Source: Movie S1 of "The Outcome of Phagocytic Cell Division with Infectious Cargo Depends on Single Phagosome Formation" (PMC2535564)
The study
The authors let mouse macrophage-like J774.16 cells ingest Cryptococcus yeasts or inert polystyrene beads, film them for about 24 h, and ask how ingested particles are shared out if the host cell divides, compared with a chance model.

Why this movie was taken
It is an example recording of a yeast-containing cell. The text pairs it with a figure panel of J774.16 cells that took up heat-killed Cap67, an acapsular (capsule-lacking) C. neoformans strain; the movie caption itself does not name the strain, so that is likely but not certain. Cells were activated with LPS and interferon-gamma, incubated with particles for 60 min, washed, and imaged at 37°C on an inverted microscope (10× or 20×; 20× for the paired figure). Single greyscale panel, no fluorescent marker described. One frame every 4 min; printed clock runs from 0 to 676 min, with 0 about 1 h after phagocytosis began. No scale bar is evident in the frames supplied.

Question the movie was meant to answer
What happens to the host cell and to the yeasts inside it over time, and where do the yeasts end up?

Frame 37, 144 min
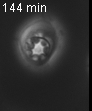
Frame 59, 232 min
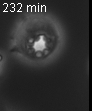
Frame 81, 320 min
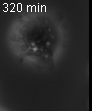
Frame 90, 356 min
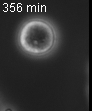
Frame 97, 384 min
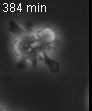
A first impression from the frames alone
The shared-looking space swells and collapses in both generations, and spreading alone does not explain it. Seen: the space is large at 144-232 min in the mother and shrinks to a remnant by 320. It returns in the daughter, is large at 536-560 and is reduced to small patches by 596-612. Its size does not follow spreading in a fixed way: it collapses while the mother is broad (288-320), enlarges while the daughter broadens (520-536), then shrinks in a still-broad daughter. Inference: this argues against a pure flattening artefact and favours regulated fluid and membrane traffic, with ion and water exit, fusion and tubulation as candidates. The background does not predict such cycles around retained yeasts.

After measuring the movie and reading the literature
Shared yeast compartment empties before division, refills afterwards
In the one filmed mouse macrophage (1 of 1 lineages), the bright space shared by several swallowed yeasts shrank almost out of sight before the cell divided, opened again in the daughter that inherited the yeasts and then shrank again; whether this is real loss and regain of fluid is not proven.

This rests on one lineage: one mother, one loaded daughter, one division. No movie offers a second giant phagosome or a bead control, and no volume, membrane or fluid marker exists, so the deciding tests could not be run.

The cell is the one in the paper's Fig. 2A, holding heat-killed acapsular Cryptococcus. Several yeasts line a bright scalloped space that the authors mark at 132 min as a single giant phagosome. Its projected area falls in the mother from 120 px at 144-232 min to 81, 48 and 23 px by 304-324 min. In the loaded daughter it rises from 22 to 74 px at 536-560 min and falls to 30 px by 584-608 min. These changes survive three cut-offs and seed jitter. Brightness stays high while the mother's area first falls, and artificial blur alone barely alters area, so simple defocus is unlikely; the faint last remnant is less certain.

Several results weaken the story. The mother's decline is jumpy, rebounding to 104 px at 280 min. The daughter's second fall is accompanied by fading, is smaller at a looser cut-off, and is crossed by yeasts after 564 min. The space also opens earlier than first stated, by about 92-124 min, and a bright gap is visible at 396-404 min before being hidden or lost.

Spreading alone does not fit both generations, but the support is modest. Halo-inclusive cell area is flat during the mother's collapse. The link to core brightness, a rough guide to thickness, is positive in the mother and negative in the daughter by both methods. A similar reversal by halo radius depended on the chosen centre and is dropped. Short-term correlations are weak. Flattening may still contribute in the mother.

Real loss and regain of lumen is the best reading, about 60% likely; repacking of yeasts is the main rival. Only the area of a pale gap is seen. Volume is inferred, and ion or water exit, fusion, tubulation and PIKfyve are untested.

All five figures were opened. Fig. 2A shows the collapse without comment and ends at 492 min; the text says giant-phagosome integrity was maintained during division. The nearest mechanistic paper opened reports macropinosome shrinkage through sodium and chloride exit, without particles, re-expansion or division. What remains new is a yeast-filled compartment shrinking before mitosis and re-opening in one daughter, once. Labelled volume imaging of several lineages would decide it.

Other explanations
1. Yeasts repack as the cell flattens, closing the projected gap without regulated fluid movement: about 25%. For: mother space tracks core darkening; abrupt reshaping at 280-288 min; yeasts cross the daughter gap after 564 min. Against: flat cell area; core relation reverses in the daughter.
2. Focus or phase-halo brightness: about 10% as main cause, more for the remnant after 304 min and for 408-470 min. For: sharpness falls to 4.7 by 304-324; a free yeast clump also looks bright (about 190). Against: blur control; the clump is sharp at 268-292 min while the space shrinks, though a floating clump is a weak focus reference.
3. Leakage or release to the outside: about 5%. No expelled yeast is seen.
Variant of the best reading: the phagosome splits into tight compartments and re-fuses. Dispersed yeasts at 308-328 min fit, but this cannot be separated without a membrane label.

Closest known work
NEAREST: PMC2535564 (source, opened): same cell; giant phagosome reported, collapse visible in Fig. 2A but undescribed. Left as new: the measured shrinkage, and re-opening and second shrinkage in the daughter.
NEAREST ON MECHANISM: PMC9203271 (opened, passages): macrophage macropinosomes shrink to about 20% of volume between 5 and 15 min by Na+ and Cl- exit. Same kind of event; differs in vacuoles without particles, a faster time course, no re-expansion and no division. Whether the same mechanism acts here is untested.
PMC1988836 (opened, passages): massive vacuoles in macrophage-like cells after Cryptococcus extrusion; here the yeasts stay.
PMC3279510 (opened, passages): Leishmania vacuoles enlarge, fuse, remodel or divide in 3D; no link to host mitosis in the passages found.
PMC2920849 (opened, passages): cryptococcal phagosomes are permeabilised and expelled by fusion; no such cycle in the passages read.
PMC2670303 (opened, passages): human monocytes, extrusion and spread; no match.
PMC5432432 (abstract only): IFN-gamma and Rab20 keep M. tuberculosis phagosomes spacious. PMC9630563 (abstract only): macropinosome resolution review.

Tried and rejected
Automatic largest-bright-patch segmentation: rejected, it joins the bright rim of rounded cells. Local-contrast footprint: rejected, it shrinks falsely on the flat cell and merges sisters, so its rho of 0.56 is discarded. Sign reversal by halo radius: rejected, depends on the chosen centre; only the core-brightness reversal is kept. Free yeast clump as focus reference: weak. Measuring 328-456 min: not attempted, rounding and mitosis hide the space. Bright-patch measure in S4: only a rough check, since it includes bright yeasts. Not possible: beads, second lineage, volume, membrane or fluid markers, inhibitors.

